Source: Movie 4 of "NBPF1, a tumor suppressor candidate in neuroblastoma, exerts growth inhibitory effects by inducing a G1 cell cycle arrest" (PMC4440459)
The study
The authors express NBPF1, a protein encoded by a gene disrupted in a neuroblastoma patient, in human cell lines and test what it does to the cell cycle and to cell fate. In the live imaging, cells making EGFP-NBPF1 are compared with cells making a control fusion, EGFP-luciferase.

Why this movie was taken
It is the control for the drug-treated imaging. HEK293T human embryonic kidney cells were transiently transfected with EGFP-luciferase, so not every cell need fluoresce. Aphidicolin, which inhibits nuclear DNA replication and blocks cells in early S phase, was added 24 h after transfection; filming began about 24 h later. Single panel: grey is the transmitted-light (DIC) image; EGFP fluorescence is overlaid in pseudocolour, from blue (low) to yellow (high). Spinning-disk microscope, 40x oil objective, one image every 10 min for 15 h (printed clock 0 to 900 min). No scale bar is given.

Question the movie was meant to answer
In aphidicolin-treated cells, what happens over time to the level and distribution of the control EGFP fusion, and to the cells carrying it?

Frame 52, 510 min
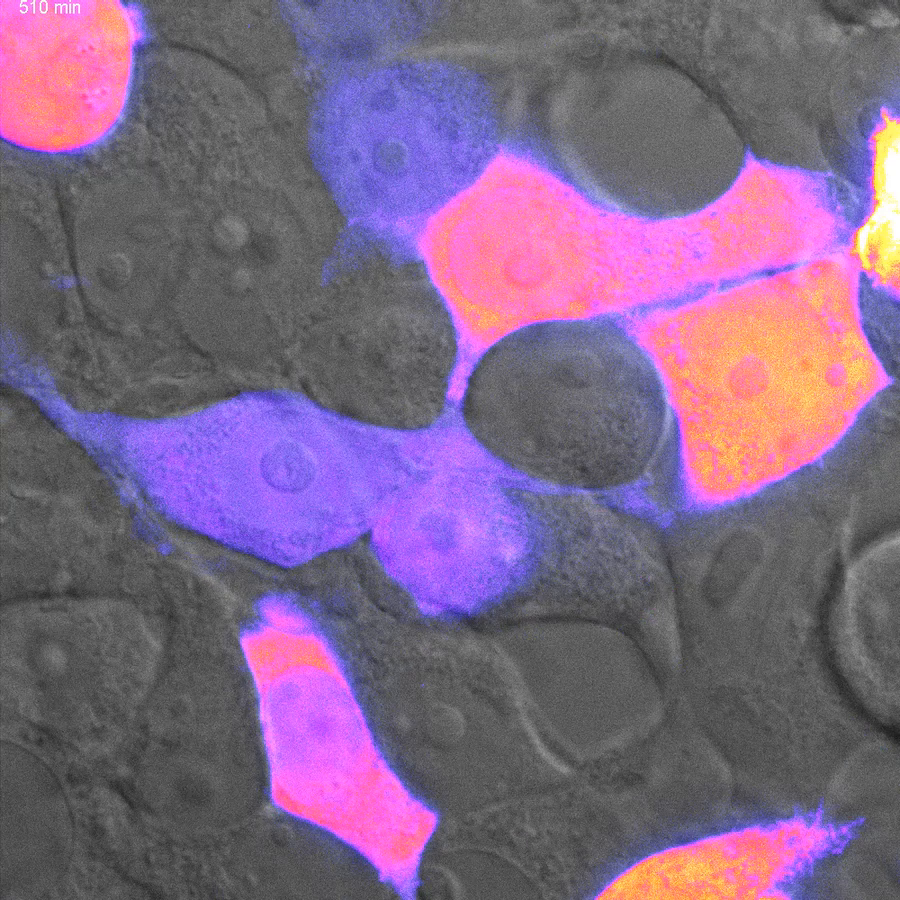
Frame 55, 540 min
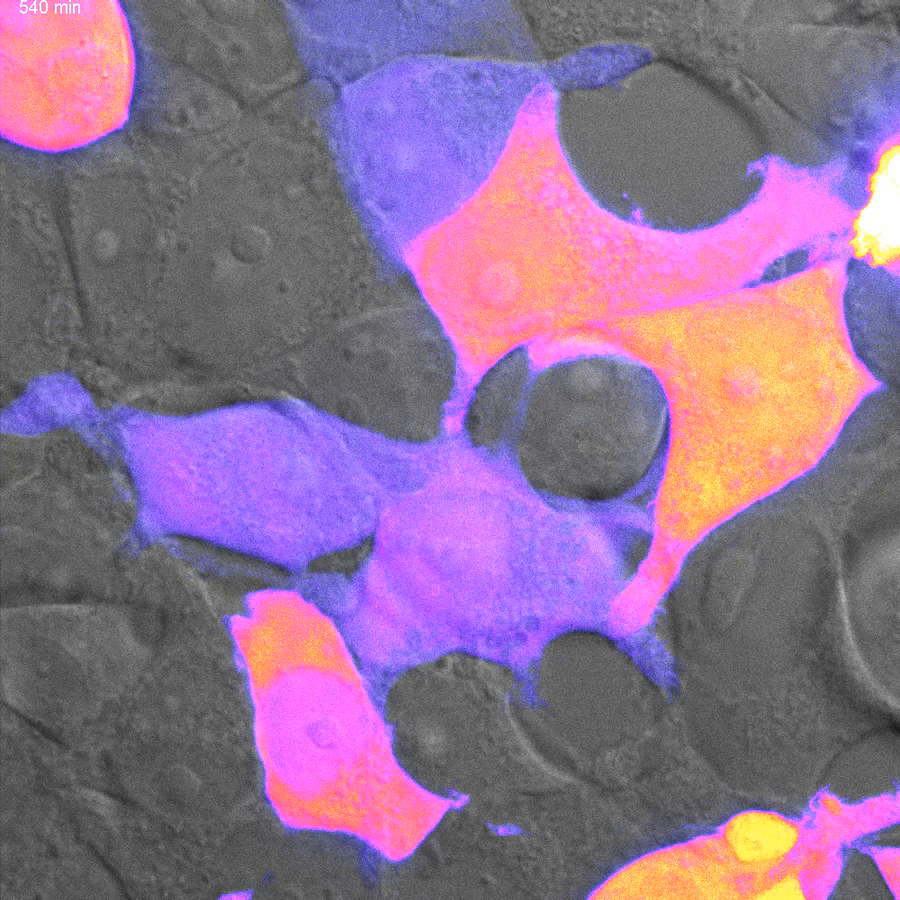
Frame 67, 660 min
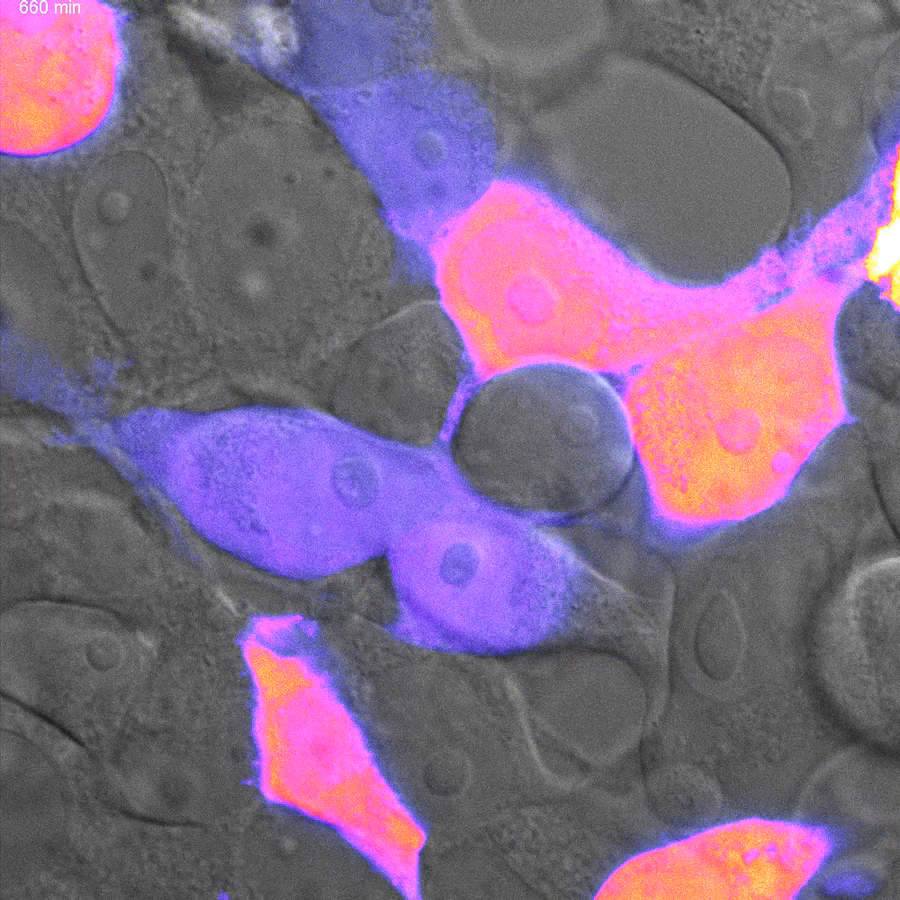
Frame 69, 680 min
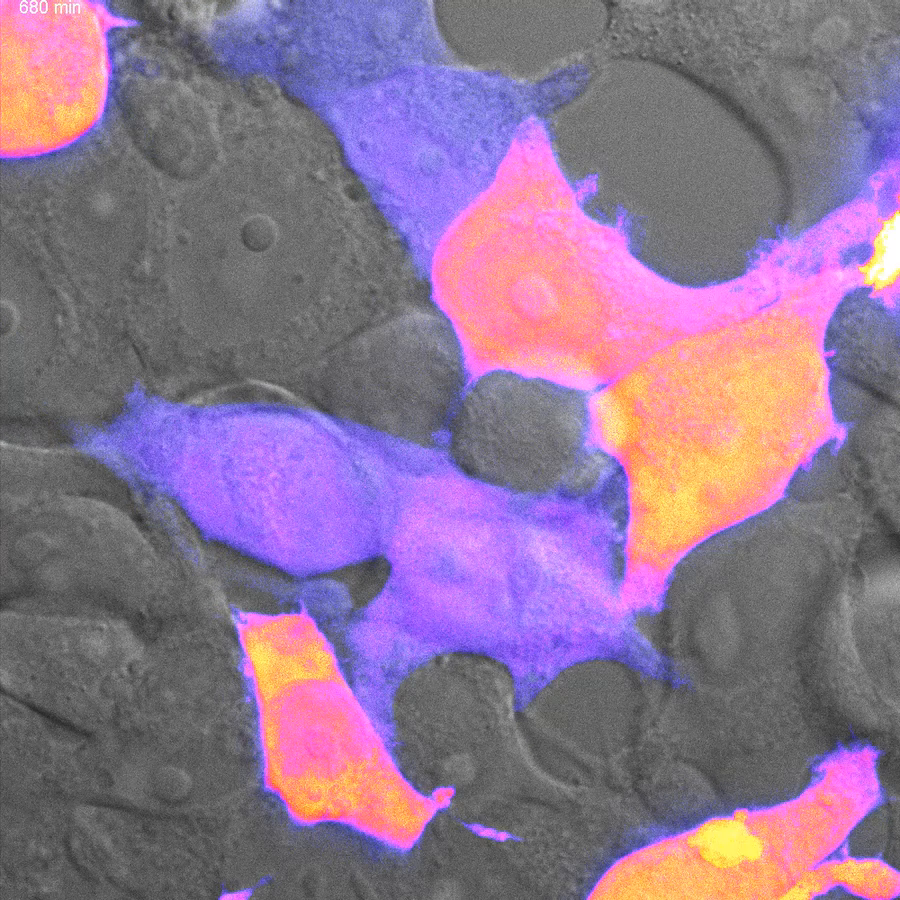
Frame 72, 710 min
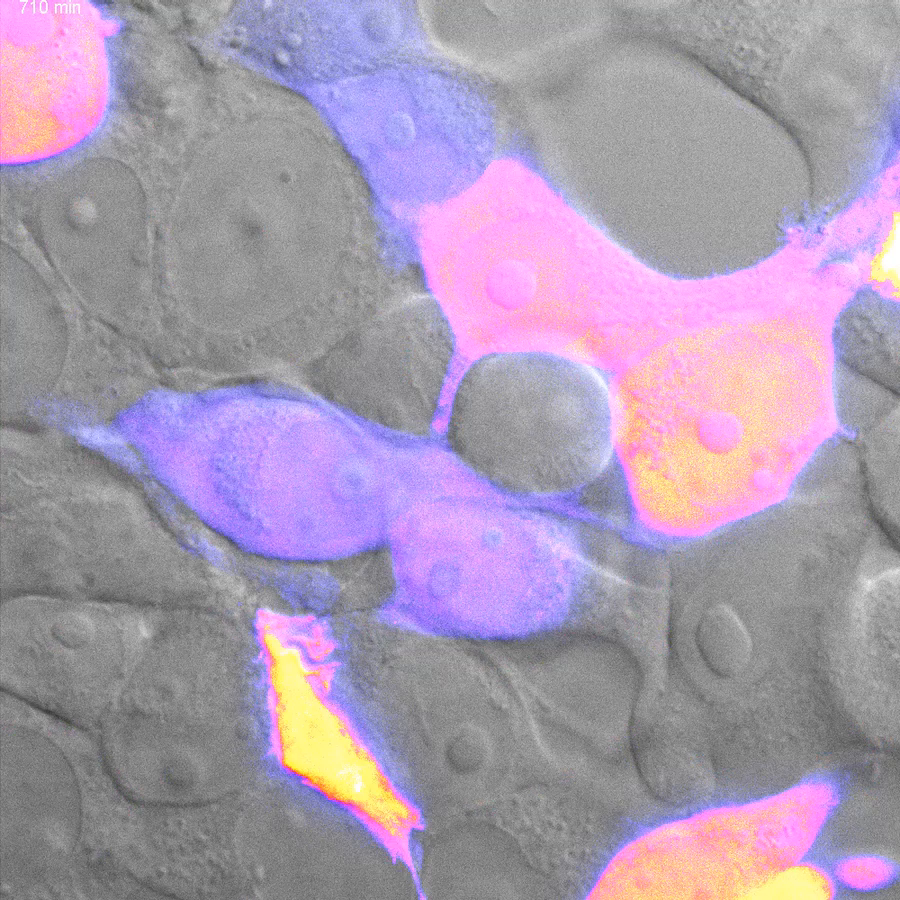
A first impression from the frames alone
Nuclear exclusion of EGFP-luciferase is lost about two hours before the cell collapses. In similar basal planes this nucleus is clearly dimmer than its cytoplasm up to 490-500 min, distinctly brighter at 540 min, and near the cell average by 580-590 min. The cell stays spread, with a visible nucleus and nucleolus, until 690 min, then collapses by 710 min. A roughly 90 kDa fusion should cross intact nuclear pores slowly, so the filling may be an early failure of the nuclear barrier and a forerunner of death. Neighbours' nuclei and levels do not change in step. Caveats are one cell, focus shifts, and thickening cytoplasm above and below the nucleus.

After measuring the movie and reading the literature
Nucleus fills gradually before one cell collapses
In the one drug-treated control cell in which this could be followed, a large fluorescent protein held at about half strength in the nucleus for eight hours seeped in over the last three and a half hours before the cell collapsed, which fits a nuclear barrier turning leaky but does not prove it, since a healthy untreated cell also filled, more slowly.

What cannot be shown comes first. This is one cell, with no death marker, no stacks and no second tracer; and the one other cell in which filling could be followed, in the undrugged Movie 1, filled its nucleus and lived. Filling of the nucleus is therefore not in itself a sign of death.

EGFP-luciferase is meant to be an inert marker. At roughly 90 kDa (established knowledge) it should pass nuclear pores only slowly. In one aphidicolin-treated HEK293T cell of Movie 4 its nucleus stays at about half the cytoplasmic level for eight hours and is level with it when the cell collapses.

I inverted the pseudocolour to relative intensity (synthetic check). The nuclear/cytoplasmic ratio was 0.50 for five hours and 0.55 at 490 min. It then climbed to 0.63 at 540, 0.71 at 590 and 0.85 at 690 min, reaching 1.0 at collapse, 710 min. The microscope wandered between two planes, but the rise appears in each (0.55 to 0.85 and 0.55 to 0.91). Other regions give the same shape. Two of two bright neighbours stayed flat in the same frames (0.97-1.13 and 1.03-1.11). So the event is real, but later and more gradual than first read: at 580-590 min the nucleus was still 25-30% dimmer than cytoplasm. Nor did the cell simply stay spread; its area fell about 29% from 490 to 690 min.

The time course is what sets it apart. The surviving Movie 1 cell fills at about 0.0015 per min. The target was almost static (0.00035), then accelerated to 0.006-0.010 per min. That compares one cell with one cell and assumes both head for equal levels.

A change in the barrier is my favoured reading (55%). Cleavage that frees small EGFP able to cross normal pores (23%) would look the same. Light from thickening cytoplasm (12%) probably adds to the last points, though a 16% area loss before 490 min barely moved the ratio. The nuclear border stays visible until 690 min, so this is not wholesale rupture. Cause, mode of death and any part played by the drug are untested.

The paper prints this cell in Fig. 3A, where the loss of contrast can be seen, but calls the control constant in level. Raised nuclear permeability in apoptosis, including entry of a 104 kDa tracer before caspase activation, is reviewed in PMC7184752. What is left is a single unmarked example of known biology, and a reminder that this control's distribution is not constant.

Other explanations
1. Proteolysis in the dying cell frees about 27 kDa EGFP that crosses intact pores. About 23%. Fits the late acceleration and the persisting border; nothing in the movie separates it.

2. Optical mixing from cytoplasm above and below the nucleus as the cell contracts and thickens. About 12% as main cause; probably contributes late. For: area fell about 29% over frames 50-70 as the ratio rose. Against: area also fell about 16% from frame 14 to 50 (31,542 -> 26,425) while the ratio moved only 0.50 -> 0.55, and the higher plane, with a large sharp nuclear section, also goes 0.55 -> 0.91. No stack exists to exclude it.

3. Ordinary slow entry of the fusion, unrelated to death. About 7%. For: Movie 1 cell. Against: the target was flat for 8 h, then accelerated.

4. Display or decoding artefact. About 3%. Against: synthetic test; start and end values lie outside the clipped zone; 2 of 2 neighbours flat.

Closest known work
Nearest opened: PMC7184752 (review 2020, 'The nuclear envelope: target and mediator of the apoptotic process'; passages). It states that nuclear envelope permeability rises in apoptosis by caspase cleavage of pore proteins, and that leakiness can occur early, before caspase activation or mitochondrial permeabilisation, with entry of large molecules (4xCherry, 104 kDa). It cites Faleiro & Lazebnik 2000, Ferrando-May 2001, Bano 2010 and Strasser 2012; my searches did not find these and I did not open them. Same: a large cytoplasmic protein enters the nucleus before the cell falls apart. Left as new: only the setting, one aphidicolin-treated HEK293T cell with a continuous 10-min record, without any marker.
PMC10476967 (not opened, abstract opening only): caspases degrade nucleoporins in apoptosis and trim pores sublethally.
PMC9437005 (not opened, abstract opening only): size-dependent passive passage through pores; relevant to slow filling in Movie 1.

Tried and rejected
Focus change as sole cause: rejected by splitting planes. Display offset: -20 to +10. Clipped colour zone: synthetic test. Alternative regions: same shape, values shift by about 0.05. Shrinkage alone: 16% area loss before frame 50 gave almost no rise. First segmentation failed in many early frames (C of 1-4) because the threshold lay near the nuclear value; redone in a check. Dim-neighbour ratios too noisy, replaced by the two bright neighbours. First colour script failed on a missing module. 'Filling means death': rejected by Movie 1. Movie 1 values are themselves uneven (0.62 at frame 52, 0.48 at 67, 0.76 at 73) as that cell changes shape. Searches for the primary apoptosis papers did not find them.

